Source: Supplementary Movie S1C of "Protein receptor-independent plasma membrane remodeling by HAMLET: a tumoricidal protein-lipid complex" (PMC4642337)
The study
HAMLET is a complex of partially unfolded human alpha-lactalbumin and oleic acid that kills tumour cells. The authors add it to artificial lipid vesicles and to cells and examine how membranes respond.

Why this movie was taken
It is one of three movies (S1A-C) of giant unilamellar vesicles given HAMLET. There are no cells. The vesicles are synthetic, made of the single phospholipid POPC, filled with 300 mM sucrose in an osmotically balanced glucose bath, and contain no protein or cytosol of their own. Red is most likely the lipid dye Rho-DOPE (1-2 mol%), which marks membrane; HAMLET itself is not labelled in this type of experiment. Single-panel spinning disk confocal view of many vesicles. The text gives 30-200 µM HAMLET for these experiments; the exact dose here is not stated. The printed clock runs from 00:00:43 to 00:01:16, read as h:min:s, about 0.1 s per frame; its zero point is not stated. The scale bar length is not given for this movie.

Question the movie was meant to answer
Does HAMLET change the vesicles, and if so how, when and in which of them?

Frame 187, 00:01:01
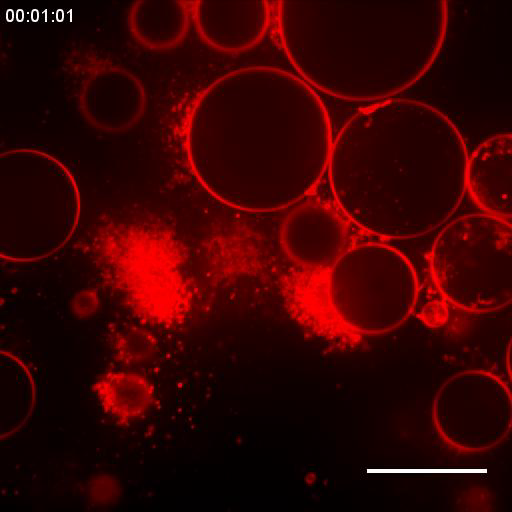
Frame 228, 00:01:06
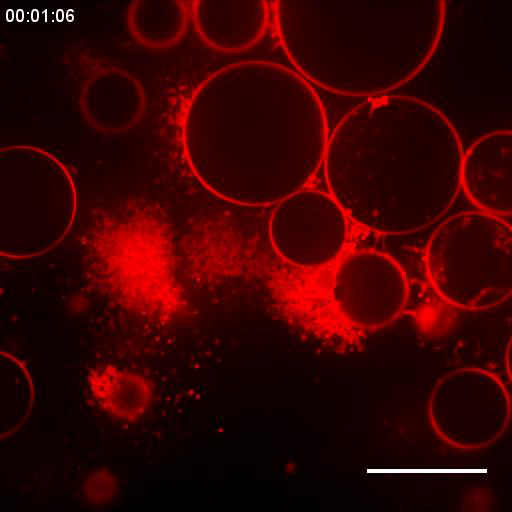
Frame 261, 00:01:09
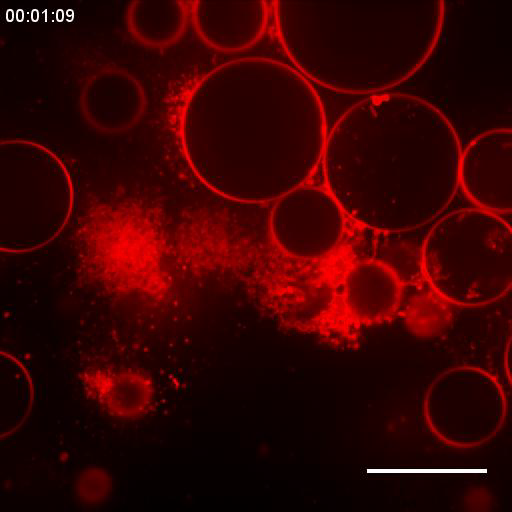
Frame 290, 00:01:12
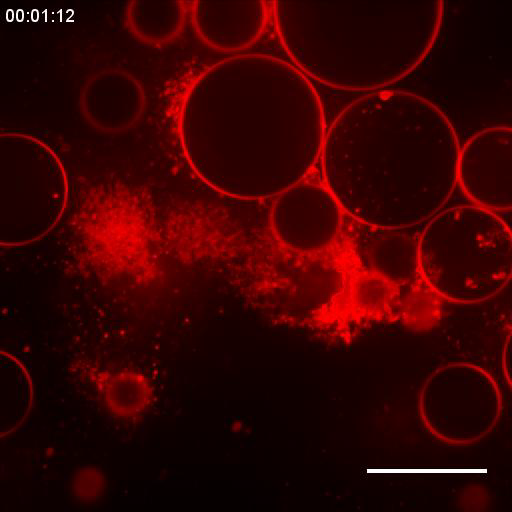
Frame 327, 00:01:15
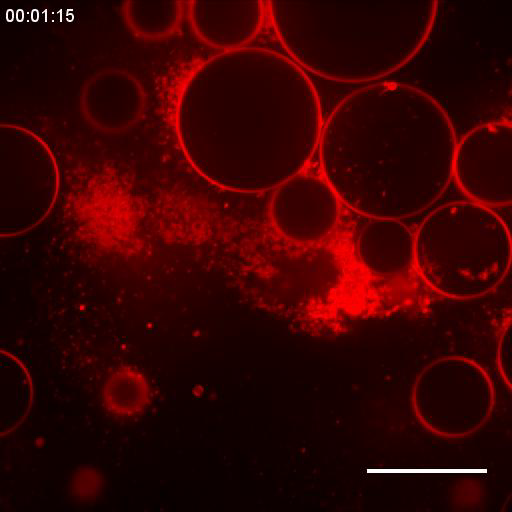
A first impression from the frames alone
Round shrinkage switches from slow to fast about 15 s after resealing. Seen: after resealing the vesicle narrows by only a few percent per interval while round and sharp. From about clock 00:01:02 it narrows much faster, without a retracting tear, until the lumen is lost. Established: a closed sphere that shrinks and stays round must lose both volume and smooth area. Inference: a second process may begin, such as a longer-lived pore, or a cap that has become an efficient sink for bilayer. A smaller radius under constant line or membrane tension would also raise Laplace pressure and speed outflow. The switch comes close to when a smooth vesicle comes into focus beside the cap, which may be coincidence. The rim softens later, so defocus could exaggerate the final part.

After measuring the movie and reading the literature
Vesicle shrinkage speeds up, already plotted
About 16 seconds after a torn lipid vesicle becomes round again, it starts shrinking about five times faster while still round, as 2 of 5 tracked vesicles did, and the source paper already plots this as 'two regimes of shrinkage'.

What cannot be tested comes first: with a lipid dye in one plane there is no direct test of pore, volume route or cause. What can be tested is whether the radius speeds up.

It does. A giant vesicle in S1C tears, is round again by about frame 40, and grows a tubule-like cap. I fitted its lumen edge in every frame. The radius falls at 0.042 px per frame, then at about 0.204, with a break at frame 199, about 16 s after it becomes round. The break stays at frames 196-201 for every window tried. Two neighbouring vesicles hold their size.

How abrupt it is remains uncertain. A rounded change over roughly 1-2.5 s fits as well or better, and the cap-free arc alone prefers a more gradual change. I claim a speed-up, not a sharp kink.

Defocus matters later. The rim is reasonably sharp for the first seconds but softens from about frame 225, and I do not interpret the curve after about 270. A reference vesicle crossing focus is blurrier at the same fractional radius, so leaving the plane does not explain the speed-up, though that is one reference.

The count is modest. Slow-then-fast shrinkage appears in 2 of 5 vesicles tracked: this one and the S1A vesicle, which keeps a crisp rim to half its radius. S1A bends gradually: a cubic beats a hinge. S1B speeds up modestly, then stalls. The S8 vesicle has at most about a second of slow change, then shrinks fast and decelerates; the left S1C vesicle has no slow phase. S6 bursts outright.

As for mechanism, a single fixed pore driven by Laplace pressure is excluded in S1C, because the quantity that should stay constant triples and then falls. Faster uptake of bilayer by the cap is a reasonable inference, but gradual feedback within one process, or a new leak, is not excluded. Nearly constant area loss in S1C would also follow from constant tension on an evenly leaky membrane, and S1A does not show it. The arriving neighbour is probably coincidence.

The paper already has the phenomenon. Figure 1C plots diameter for what appears to be the S1A vesicle, bending from slow to fast over several points, and its caption names 'two regimes of shrinkage'. The passages read give no reason for the two rates. Outside it, melittin causes surface particles followed by rapid shrinkage. What remains is a second, finer-timed example with one simple model excluded.

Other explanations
1) Leaving the focal plane at constant size. FOR: rim softens from about frame 225, lumen haze, tethered neighbour blurs from about 205, other vesicles move in z. AGAINST: one reference vesicle crossing focus keeps 0.65 of its edge slope at 0.92 of full radius and 0.42 at 0.76; the shrinking vesicle keeps about 0.87 and 0.58 (ratios; one reference, different size). S1A speeds up without blur. About 10% as sole cause; likely contributor after frame 245.
2) Laplace outflow through one fixed pore (R^4 linear). FOR: accelerates. AGAINST: R^3 dR/dt goes from about -3,700 to -11,000, then falls to -3,000; the R^4 plot still breaks at frames 195-200. Under 5%.
3) One process with gradual positive feedback (more HAMLET bound or more tubules). FOR: rounded onset in S1A and in the S1C cap-free fit. AGAINST: the S1C whole-rim fit changes within about 1-2.5 s. About 35%; overlaps the best explanation, which is a claim about rate.
4) Arriving neighbour as trigger. FOR: sharp around frames 198-210. AGAINST: begins entering near 160; none seen in S1A. About 5%.
5) A new longer-lived pore. FOR: volume must leave; dark notch at the rim-cap junction clear by 198-225. AGAINST: faint by 180-190, in visible compression blocks. Not separable from a faster sink.

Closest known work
PMC4642337 (source, opened): same slow-then-fast curve for the S1A vesicle; S1C is not plotted and the trigger not discussed. Nearest outside paper, PMC3705284 (melittin; passages read): liposomes gather bright surface particles, then shrink rapidly ('phased shrinkage'); different agent, ends as condensed liposomes, no comparable radius curve in the passages read. PMC8188222 (passages read): charged vesicles tear, tubulate at the pore rim and may close to a smaller vesicle attached to tubes ('partial bursting'); no later fast round shrinkage in the passages read. PMC2826418 (passages read): HAMLET binds giant vesicles and disturbs membranes; no shrinkage curve in the passages read. Left as new: only a finer-timed second example, with a fixed-pore law excluded in it.

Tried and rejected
Rim-maximum circle fit on a free arc: biased outward, replaced by the inner-edge fit. Lower-right vesicle and second entering vesicle did not track cleanly, not used. Free-exponent, R^2, R^3 and R^4 laws without a break rejected for S1C. A sharp hinge in S1A, claimed in my first draft, is withdrawn: cubic and rounded hinge fit better. Left S1C vesicle: steady about -0.2 px/frame from frame 1, speeding up after about frame 75, but the fit is poor by then, so not counted. Notch as a pore not accepted. Cap intensity as lipid budget not attempted (near saturation).

